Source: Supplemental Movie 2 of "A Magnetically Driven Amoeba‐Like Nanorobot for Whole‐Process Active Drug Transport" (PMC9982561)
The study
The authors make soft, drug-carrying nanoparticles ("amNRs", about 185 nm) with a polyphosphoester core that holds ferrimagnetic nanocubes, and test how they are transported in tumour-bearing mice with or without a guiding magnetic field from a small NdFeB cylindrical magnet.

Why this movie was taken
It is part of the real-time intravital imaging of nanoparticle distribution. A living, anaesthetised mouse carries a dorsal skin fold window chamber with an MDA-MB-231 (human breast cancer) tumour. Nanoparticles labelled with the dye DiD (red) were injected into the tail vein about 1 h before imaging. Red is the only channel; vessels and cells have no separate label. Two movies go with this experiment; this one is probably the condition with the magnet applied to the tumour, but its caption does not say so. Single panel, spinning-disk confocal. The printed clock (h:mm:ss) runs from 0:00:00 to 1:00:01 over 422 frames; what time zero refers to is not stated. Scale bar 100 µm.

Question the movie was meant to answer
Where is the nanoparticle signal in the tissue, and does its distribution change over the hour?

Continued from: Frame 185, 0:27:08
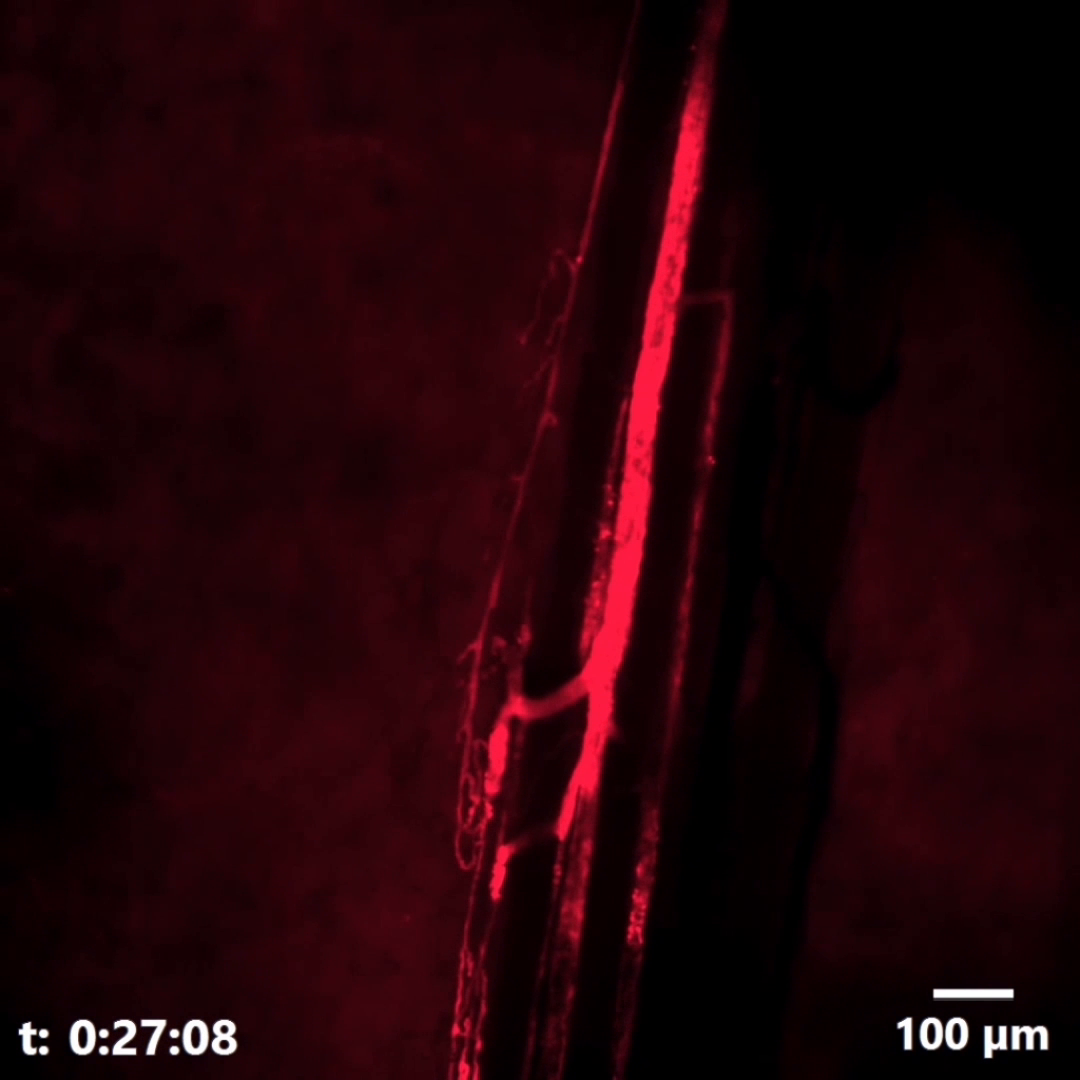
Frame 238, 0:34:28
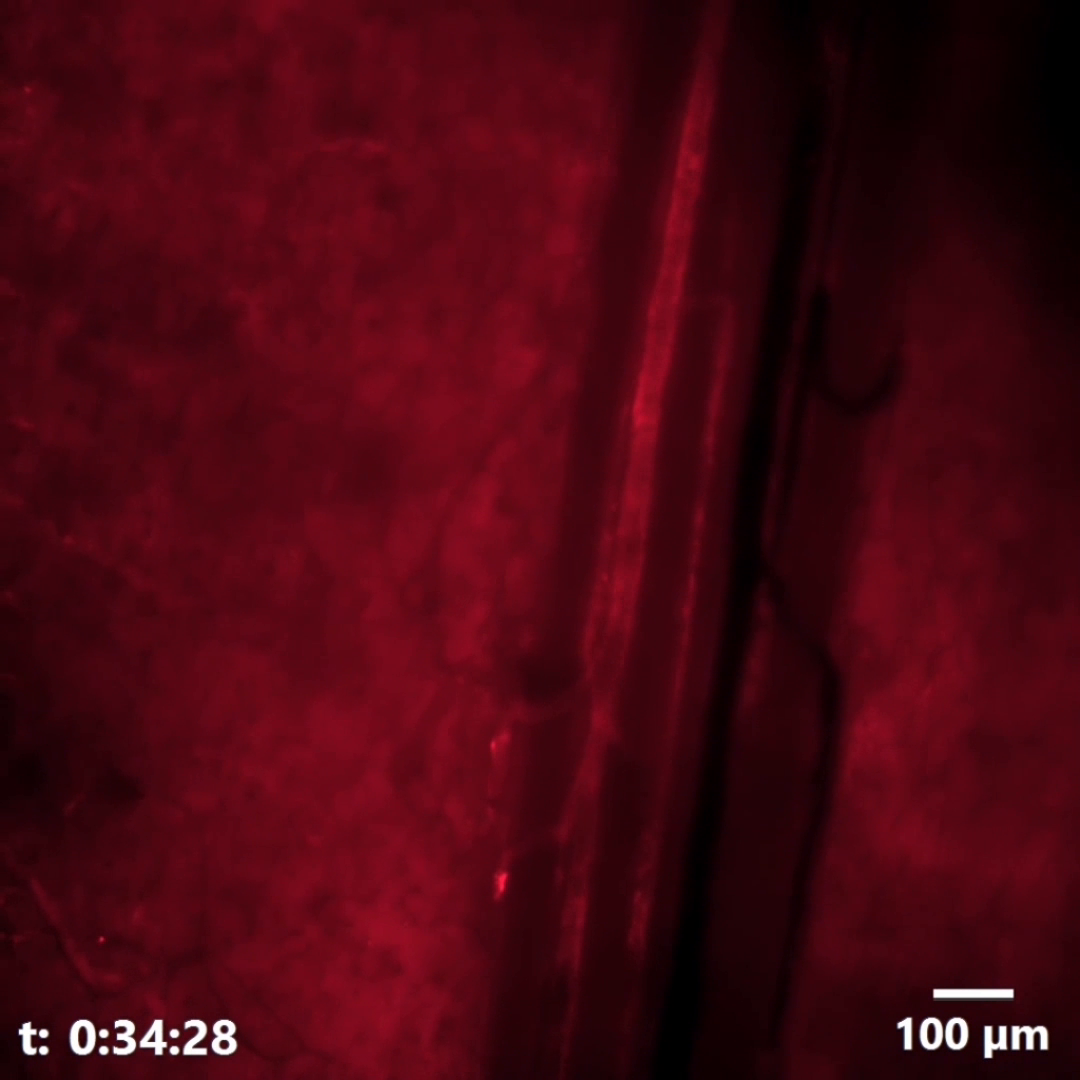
The nanoparticle signal drops abruptly in the vessels while the surrounding tissue goes on brightening, but this is a change of depth rather than a transfer. Between 28:56 and 29:12 the large vessel falls from saturation to about half and the looped thin vessel vanishes, far too fast for liver and spleen clearance. The haze was already rising and hardly registers this step; it climbs quickly to about 31 minutes and more slowly after that. The same depth change that dims the vessels therefore does not create the haze, which probably comes from a thicker or deeper layer. The vessels soften further except for two retained clumps in the side segments, which stay bright.

The haze keeps the mottled pattern it had before the drop and that pattern strengthens in proportion to its brightness, as expected if signal builds up in tissue already in view. Fine vessel-like segments and specks do appear in it far from the bundle, so a smaller focal change contributes. The bundle's dark flanks and the shadow by the branch suggest the layer lies behind it. It may hold particles leaked from other vessels, or reflect rising background. With no gradient from the large vessel's wall, leakage there or magnetic pull remains unsupported.

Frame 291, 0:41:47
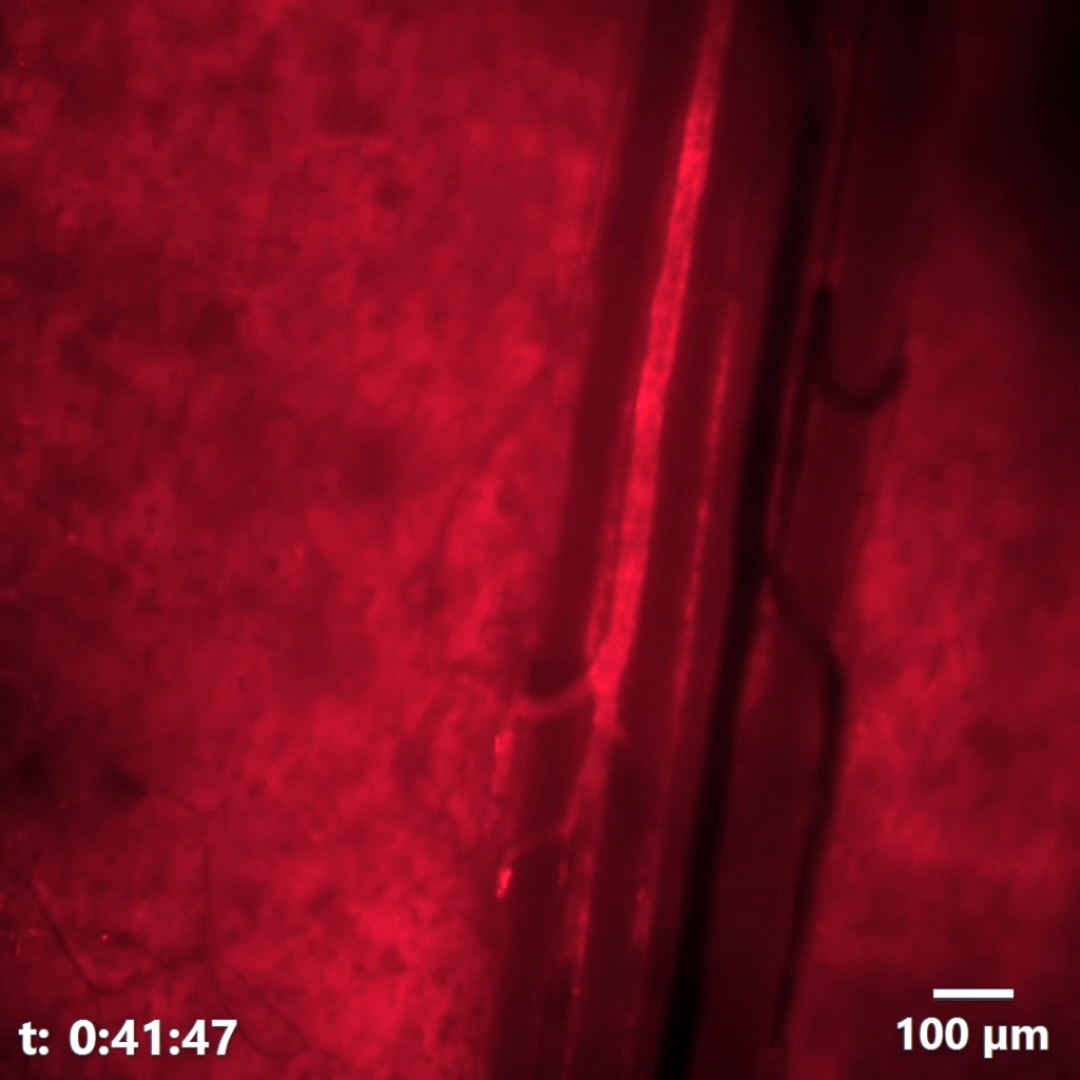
The tissue and the large vessel both gain nanoparticle signal, so the tissue is not simply filling as this vessel empties. The haze climbs steadily, while the vessel first dims to faint wall lines near 35:44, brightens at the branch junction by 36:57, then upward to a peak near 40:35. Blood would cross this distance in seconds, so that slow advance probably reflects a tilted vessel entering focus, not a front of plasma.

The haze rises straight through the vessel's dip and recovery with its mottling fixed, so slow accumulation in a neighbouring layer is plausible. Areas near the bundle and hundreds of micrometres away brighten together, with no front moving outward. Particles of this size diffuse only about 100 µm in half an hour even in water, so one vessel could not supply so wide a field; many smaller vessels, or a general rise in background, are likelier. The bundle's flanks gain about two thirds as much as the haze, so scattered or out-of-focus light from it also overlies the vessels.

Thin branching silhouettes sharpen in the haze, and one formerly bright segment now looks partly dark. These may be vessels carrying less signal than the surrounding tissue. Clumps in the side segments stay put, fitting retention; magnetic pull remains untested.

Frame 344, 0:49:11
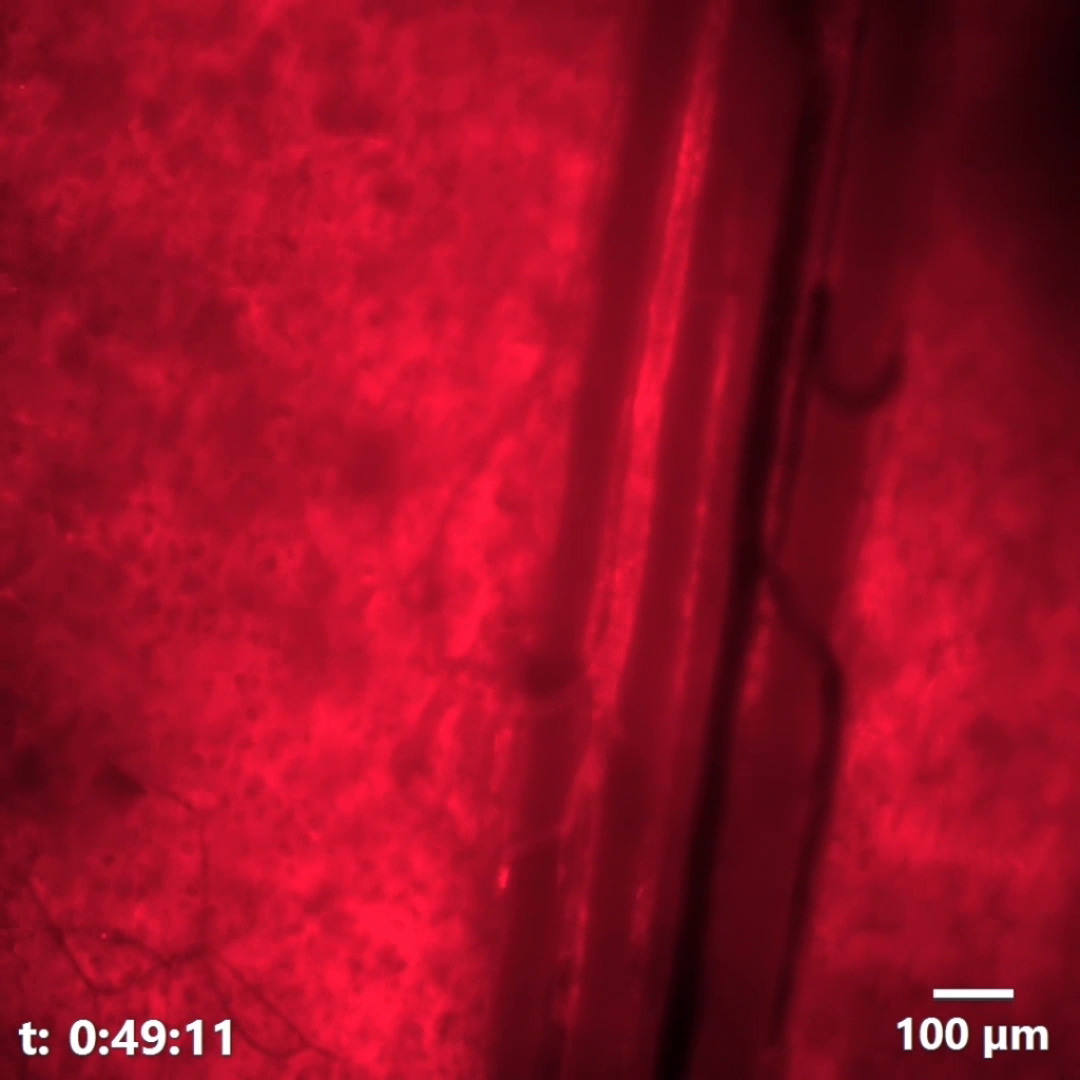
The tissue beside the vessel bundle keeps gaining signal until about 46:30, then holds nearly level to 49:11, by when it is about as bright as the large vessel or brighter. Its mottling, cell-sized dark spots and branching silhouettes stay in place as it brightens, and their contrast grows in proportion. This argues against a new layer coming into focus and strengthens the case for slow accumulation, probably of leaked particles around cells that exclude them. Released dye, particle uptake or a rising background could look similar. The bundle's flanks follow the same rise and pause at more than half the level, so light from the haze spreads over the bundle too.

The large vessel does not drain in step. Its lumen dims by 45:27, recovers at 46:41, then dims again to streaks and wall lines, while the branch joining it fades almost completely. That reversal fits small depth shifts or changing perfusion better than steady plasma clearance. The retained clumps hold position but stand out less from their surroundings.

The haze still shows no gradient from this vessel's wall, so any leakage probably comes from other vessels. Its rise on both sides of the bundle gives no direction attributable to a magnet.

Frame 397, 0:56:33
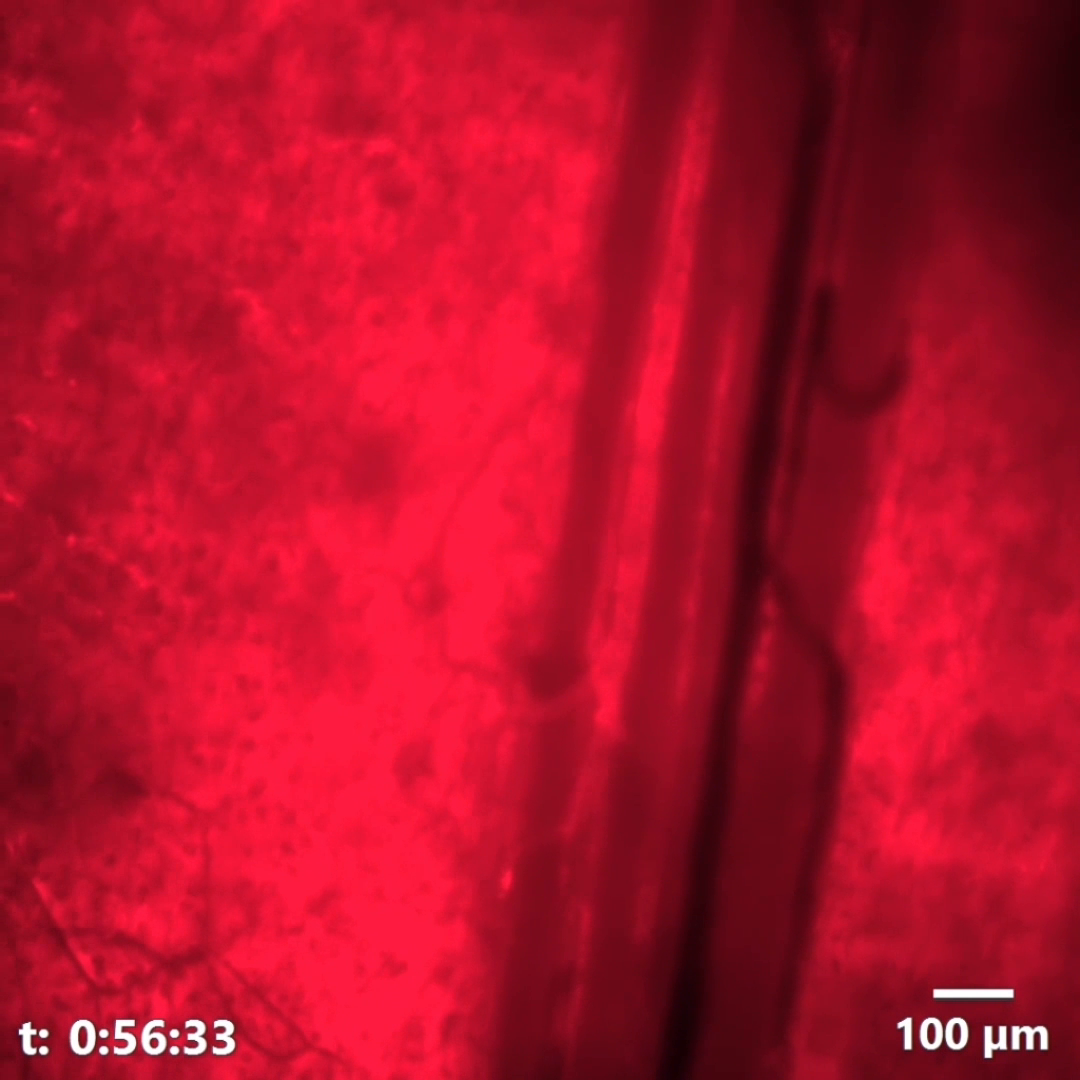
The tissue beside the vessel bundle starts gaining DiD signal again after a pause: it is almost level until about 50 minutes, then rises steadily on both sides until a broad area next to the bundle saturates. Branching silhouettes and dark, cell-sized spots stay in place, although saturation now erases fine mottling and hides further gain. This still fits slow accumulation of particles or released dye around excluding structures, but the shaded flanks of the bundle gain almost as fast, so part of the rise is scattered light or background lying over everything.

The large vessel dims by 50:27, then partly refills along its length around 52 to 53 minutes before sinking back toward the brightness of its flanks; its later gain is no more than theirs. It is therefore not draining visibly into the tissue, and its dark flank still separates it from the haze.

Far from the bundle, short bright segments and specks appear from about 51 minutes and strengthen unevenly, one along a thin dark branch. These may be capillaries carrying particles, or particles held at walls or in phagocytes; their coming and going suggests that local focus contributes. Nothing here shows magnet-directed movement.

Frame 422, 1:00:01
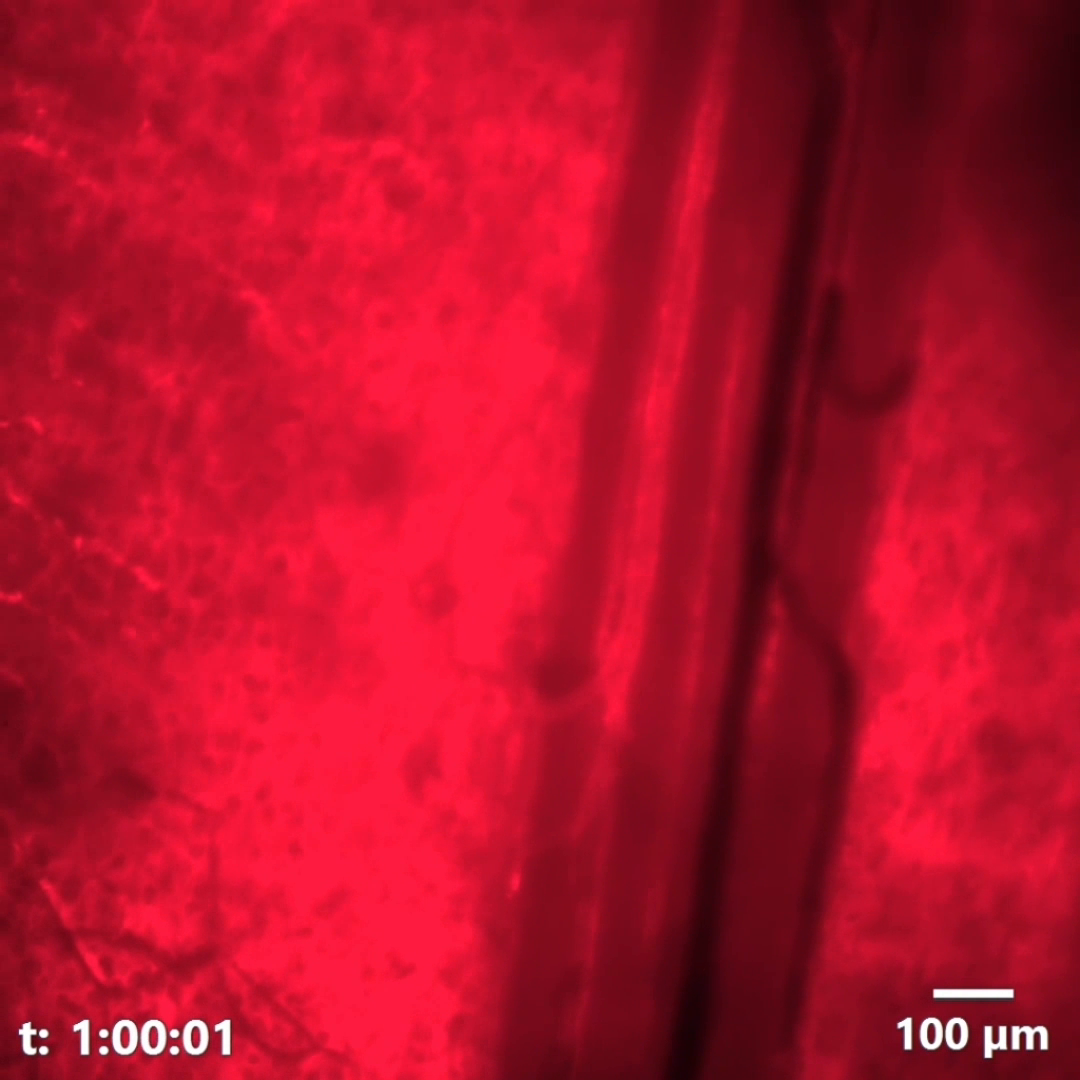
The tissue reaches the end of the hour with its DiD signal high on both sides of the vessel bundle and rising only slightly more; saturation of about a third of the area beside the bundle hides some of any further gain. Cell-sized dark spots and most branching silhouettes persist, so the signal still surrounds structures that exclude it.

The large vessel shows no sustained filling or draining: it flashes brighter for a single frame at 57:47 and otherwise stays only moderately above its flanks, ending as streaks and wall lines. A thin dark branch near the bundle fades as the far bright segments sharpen and the tissue shifts slightly, so a small depth change probably explains much of this. The clump in the lower side segment stays put, fitting retention.

Over the hour, signal goes from mainly vascular to widespread outside the visible vessels. Slow accumulation of leaked particles or released dye is plausible, because the rise was gradual and the tissue pattern fixed, but background is mixed in and focus drift disturbs the vessels. Without a visible source, a directional gradient or a no-magnet comparison within this movie, the magnet's contribution cannot be judged.

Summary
Blood carries the DiD-labelled nanoparticles through a large vessel about 40 µm wide, its branches and thinner parallel vessels. Particles can leave only across the vessel wall, or stay behind on walls or in cells. At 0:00:00 and 0:14:30 they mark these channels and the surrounding tissue is dark. The finer vessels fade early but return for single frames, at 4:43 and again at 14:30, which fits moving focus rather than clearance. Grains beside the large vessel and in side segments keep their places while the mottling in the large lumen changes, so the grains are probably retained and the blood still flows.

A tissue haze emerges near 18 to 19 minutes and climbs gradually to about 46:30, apart from a brief dip at 27:08; it pauses until about 50 minutes and then rises more slowly. It hardly reacts when the vessels drop out of focus at about 29 minutes, and its mottling stays fixed from early on. Near and distant areas rise together, without a front spreading from the large vessel. That vessel dims and recovers several times, and after about 41 minutes it stands out less and less from its flanks, which brighten with the haze.

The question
The movie answers this partly. Signal is almost entirely vascular at 0:00:00 and 0:14:30, faint in tissue at 0:27:08, and widespread on both sides of the vessel bundle at 0:41:47 and 1:00:01. The distribution of detected signal therefore changes clearly. The gradual rise with tissue features holding still supports extravascular accumulation better than a change of focus. Several things limit that reading: the display clips weak light, so the true onset is unknown; the bundle's flanks brighten at more than half the rate of the haze, so scattered light or background contributes; and saturation hides late gain. Without a vessel label, the source and exact compartment are uncertain. DiD alone cannot show that particles are intact; in other work, dye-loaded lipid droplets entered tumours nearly intact and lost integrity over hours (PMC4968657).

In the companion movie of this experiment the signal stays in vessels for the whole hour and the tissue barely brightens. If that is the no-magnet mouse, the contrast is what magnetic help would predict, but its condition is not stated here, display settings may differ, and one field of each cannot show that the magnet caused the change.

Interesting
1. A trunk running parallel to the bright vessel, with a curved branch, stays dark against the haze (27:08 to 1:00:01). It could be a poorly perfused vessel, or one whose blood absorbs light from tissue behind it. Confidence is low that it is a vessel. A second-colour dextran with z-stacks would test this.

2. Thin loops and paired lines accompany the slender vessel beside the bundle (14:30, 27:08). They could be particles on walls, in perivascular cells or in tortuous capillaries. I am confident of the structure, not its identity. Endothelial, pericyte and macrophage labels could separate these.

3. Grains in the side segments persist, and at least one clump remains at 1:00:01, while nearby lumens fluctuate. Similar grains line vessels in the companion movie, so if that one lacked a magnet they do not need it. In other work, dermal perivascular macrophages reach through endothelial junctions and capture blood-borne macromolecules (PMC4961461), and a magnet gathered similar-sized capsules into clusters near tumour vessel walls without rupturing them (PMC5176088). Confidence is moderate for retention and low for mechanism. Flow tracking, cell labels and electron microscopy of the nanocubes, with a matched no-magnet control, would test it.

